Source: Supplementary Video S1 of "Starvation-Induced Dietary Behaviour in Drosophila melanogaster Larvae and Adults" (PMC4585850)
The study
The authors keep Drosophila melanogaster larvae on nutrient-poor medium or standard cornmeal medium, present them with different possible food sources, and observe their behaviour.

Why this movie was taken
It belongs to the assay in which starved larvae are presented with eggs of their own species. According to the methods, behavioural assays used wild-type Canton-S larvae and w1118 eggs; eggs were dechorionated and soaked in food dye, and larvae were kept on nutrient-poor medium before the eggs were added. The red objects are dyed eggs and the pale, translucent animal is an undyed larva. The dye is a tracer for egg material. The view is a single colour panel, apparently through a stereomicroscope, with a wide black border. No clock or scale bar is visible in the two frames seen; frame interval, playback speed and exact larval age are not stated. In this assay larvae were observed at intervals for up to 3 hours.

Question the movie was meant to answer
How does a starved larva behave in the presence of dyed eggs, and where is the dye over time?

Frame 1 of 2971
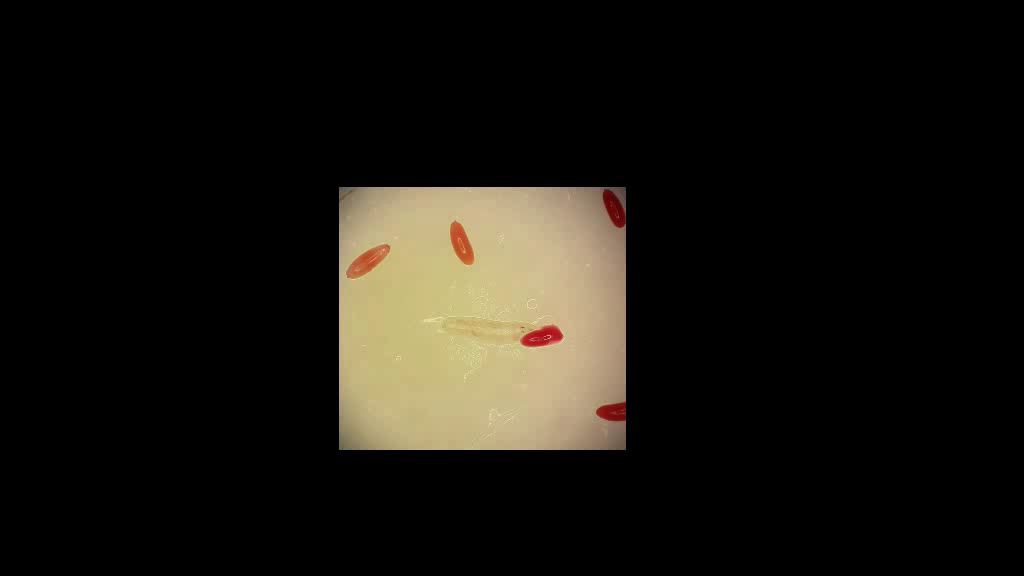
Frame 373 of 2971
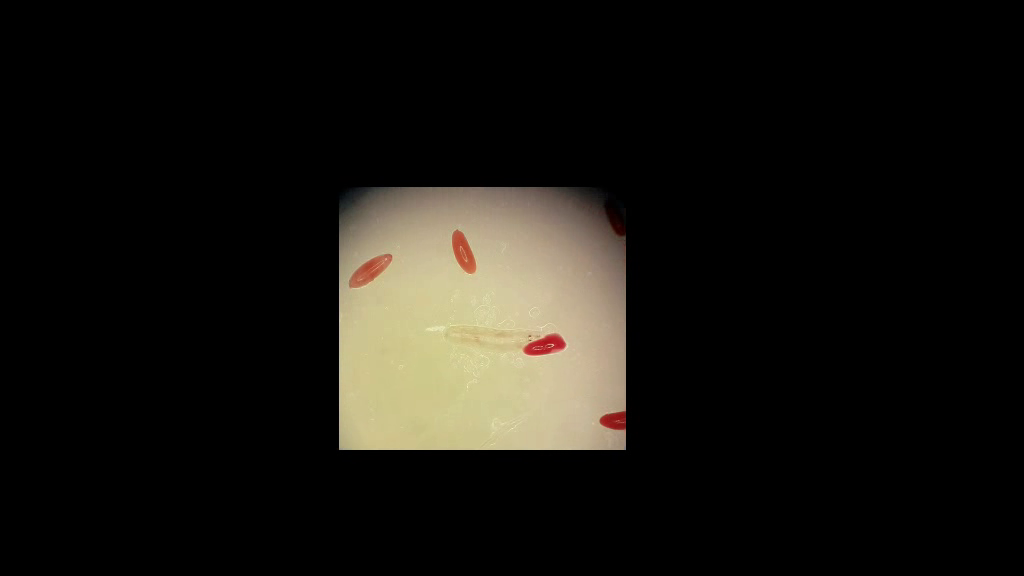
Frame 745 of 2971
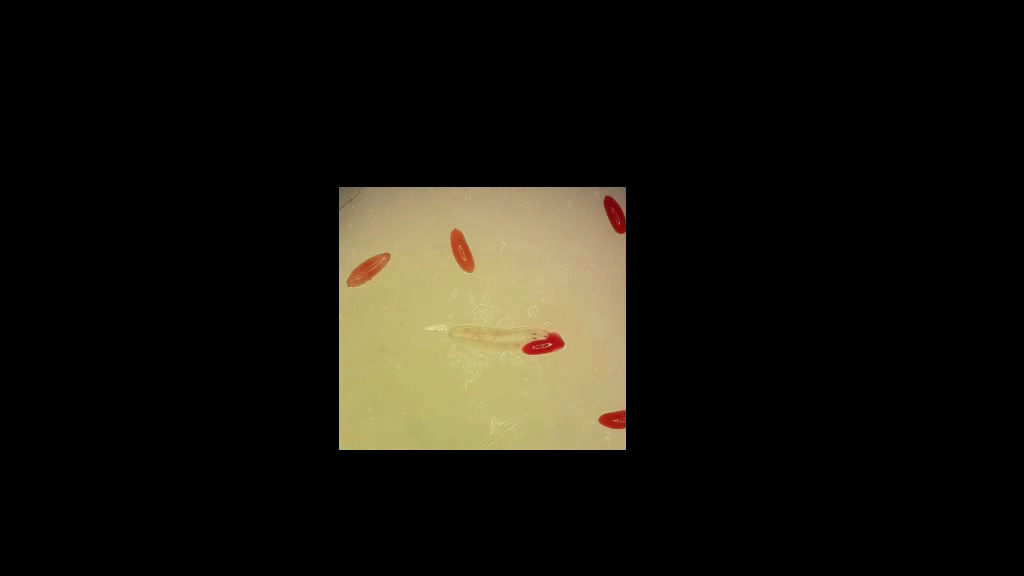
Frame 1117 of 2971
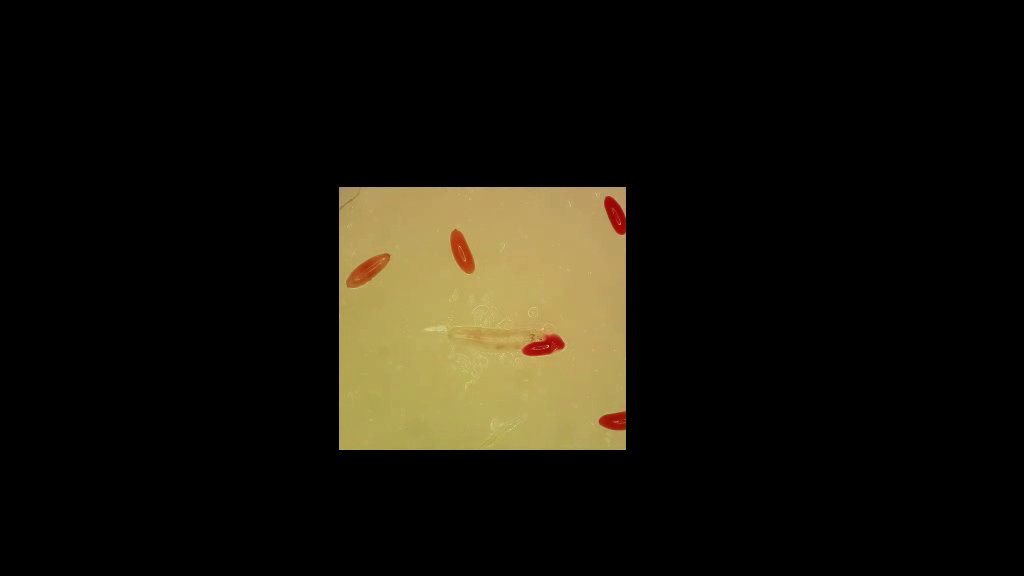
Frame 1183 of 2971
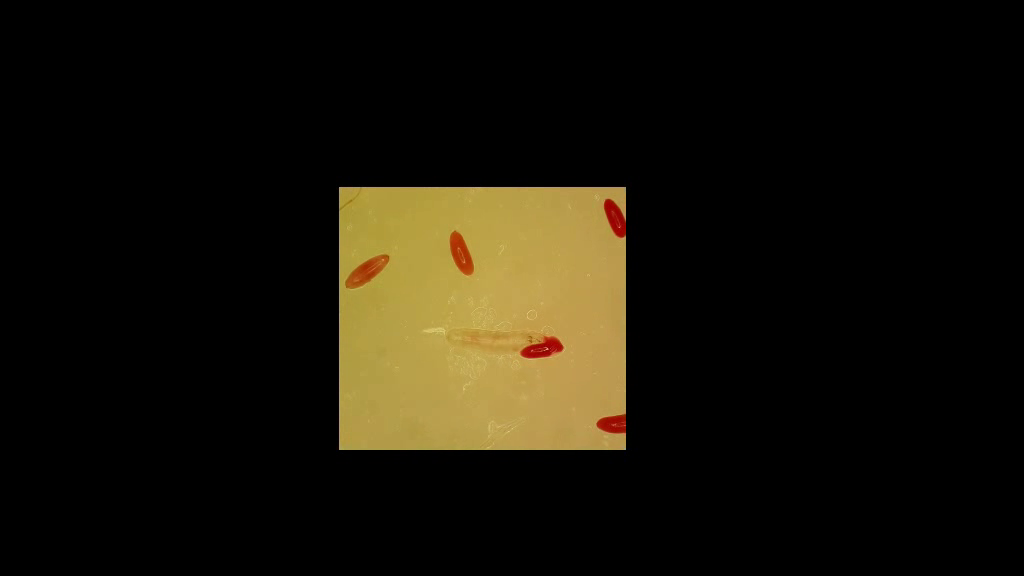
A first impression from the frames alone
The attacked egg belongs to a deeply dyed class, while two untouched eggs took up much less dye. Frames: the attacked egg and the two eggs cut off by the field edge are deep red. The two whole untouched eggs on the tail side are paler and more orange, and this ranking survives large changes of shading and tone (for example frames 1, 1591, 2377, 2971). Established knowledge: the wax layer and vitelline membrane limit entry of water-soluble dye, and other work cited in the notes found that larvae eat eggs that leak or lack wax but leave sound ones. Inference: dye depth may report eggshell permeability, and the larva may be exploiting an egg with a failed barrier. One attacked egg cannot show preference, two deeply dyed eggs were not visited, and dyeing time, egg age or position in the light could also set the colour.

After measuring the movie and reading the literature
Uneven egg dyeing, but no proven choice
In this one movie the fly egg being eaten is one of three deeply dyed eggs out of five in view, but a single egg already being eaten cannot show that larvae pick leaky eggs, and the idea that this dyeing treatment damages the shell and makes eggs edible was published in 2019.

The two things needed to say that the larva chose a leaky egg are absent: nobody measured permeability of these eggs, and the approach and first puncture were not filmed. At frame 1 the larva is already against a misshapen egg. What remains is one attacked egg in one movie.

The colour difference itself is real. The attacked egg and two edge eggs are deep red; the two whole eggs on the tail side are paler. Green density relative to background separates these three from those two in 297 of 298 frames, and the other frame could not be measured. Medians are 0.78 and 0.92 against 1.65, 1.70 and 1.90. The split holds whichever side is shaded (178 of 178 and 119 of 120 frames), so lighting is not the cause. Earlier passes were weaker: one missed pale eggs early, and one with fixed regions broke the split in two of 199 frames by density and three by red/green, probably from misplaced regions. Deep eggs are almost black in green, so their own order is unsafe, and five eggs do not define two classes.

Why dye entry differed is inference. Eggs were bleached, dried for 2-3 minutes and soaked cold in dye for 16 hours. A sound membrane normally excludes dye, whereas faulty eggs stain, so unequal barrier damage is plausible. Age, fertilisation or mixed dye batches are not excluded. The paper's stills show the same mixture by eye, including beside fed larvae, without comment.

For targeting, the count is weak: a random pick among the five would be deep with chance three in five, and two of the three deep eggs were never touched. The only other movie has no dyed eggs. Fig. 2i has pale-pink shreds beside intact deep eggs, but shredding dilutes colour, so it decides nothing. Two supplementary figures that show this experiment could not be opened.

The biological idea is already in print about this paper. A 2019 study found that larvae spare dechorionated eggs and eat pricked or dewaxed ones, and suggested that dyeing and 4 C storage here had damaged the wax. It also found that injured eggs draw no larvae and are eaten when met by accident, which fits encounter followed by feeding.

So: colour difference confirmed, barrier damage plausible, targeting undetermined. The only new part, that dye depth predicts which egg is opened, I put at about 12%. It needs dye density recorded before larvae are added, many eggs at random places, and the first puncture filmed.

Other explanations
1. Larva prefers or depends on the more permeable egg. For: 1 of 1 attacked egg is deep; injured or dewaxed eggs are eaten, intact ones spared. Against or neutral: 2 of 3 deep eggs untouched; attack already under way; injured eggs do not draw larvae and are eaten when met by accident; Fig. 2i shows pale-pink shreds with intact deep eggs, but shredding dilutes colour. A real dye-depth preference: about 15%. 
2. Lighting or white balance. Against: split survives reversal of shading. About 2%. 
3. Feeding itself darkened the attacked egg. Against: two untouched eggs are as deep. It could add to that one egg; its state before attack was not filmed. About 5%. 
4. Egg age, stage, fertilisation, thickness, or mixed dye batches (5% and 4% dye in different assays). Not excluded; about 30% contribute, compatible with barrier damage. 
5. Dye colour attracts. Against: the authors report eggs preferred to equally coloured agar, unstained eggs eaten, and red versus green carcasses not different. None compares dye depth among eggs. About 5%.

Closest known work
PMC6328083 (opened, passages), nearest: larvae spare intact and merely dechorionated eggs but eat pricked ones and about 60% of dewaxed ones; contents leak through the membrane; smearing contents on sound eggs made 30% succumb. It names this 2015 paper and says dyeing and 4 C storage may have damaged the wax. Same: broken barrier explains why such eggs are eaten. Differs: the passages read do not treat egg-to-egg dye depth. 
PMC10697589 (opened, passages): dye entry into dechorionated eggs tests shell integrity, 3-4% of control against 71-90% of mutant eggs. Same: dye as permeability test. Differs: neutral red, 10 min, no larvae. 
PMC4585850: the source, opened. 
Left as new: only the untested idea that dye depth predicts, egg by egg, which is opened.

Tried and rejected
Lighting as cause: rejected. Segmentation that missed pale eggs and fixed regions that broke the split in 2-3 of 199 frames: replaced by per-egg local thresholds. A view of approach or first puncture: none, contact exists at frame 1. Video S2 as control: no eggs. Counting attacked deep versus pale eggs in Fig. 1-2: shredding, overlap and no time series prevent it. Literature searches on egg-to-egg dye variation: nothing closer. Supplementary PDF: unavailable.

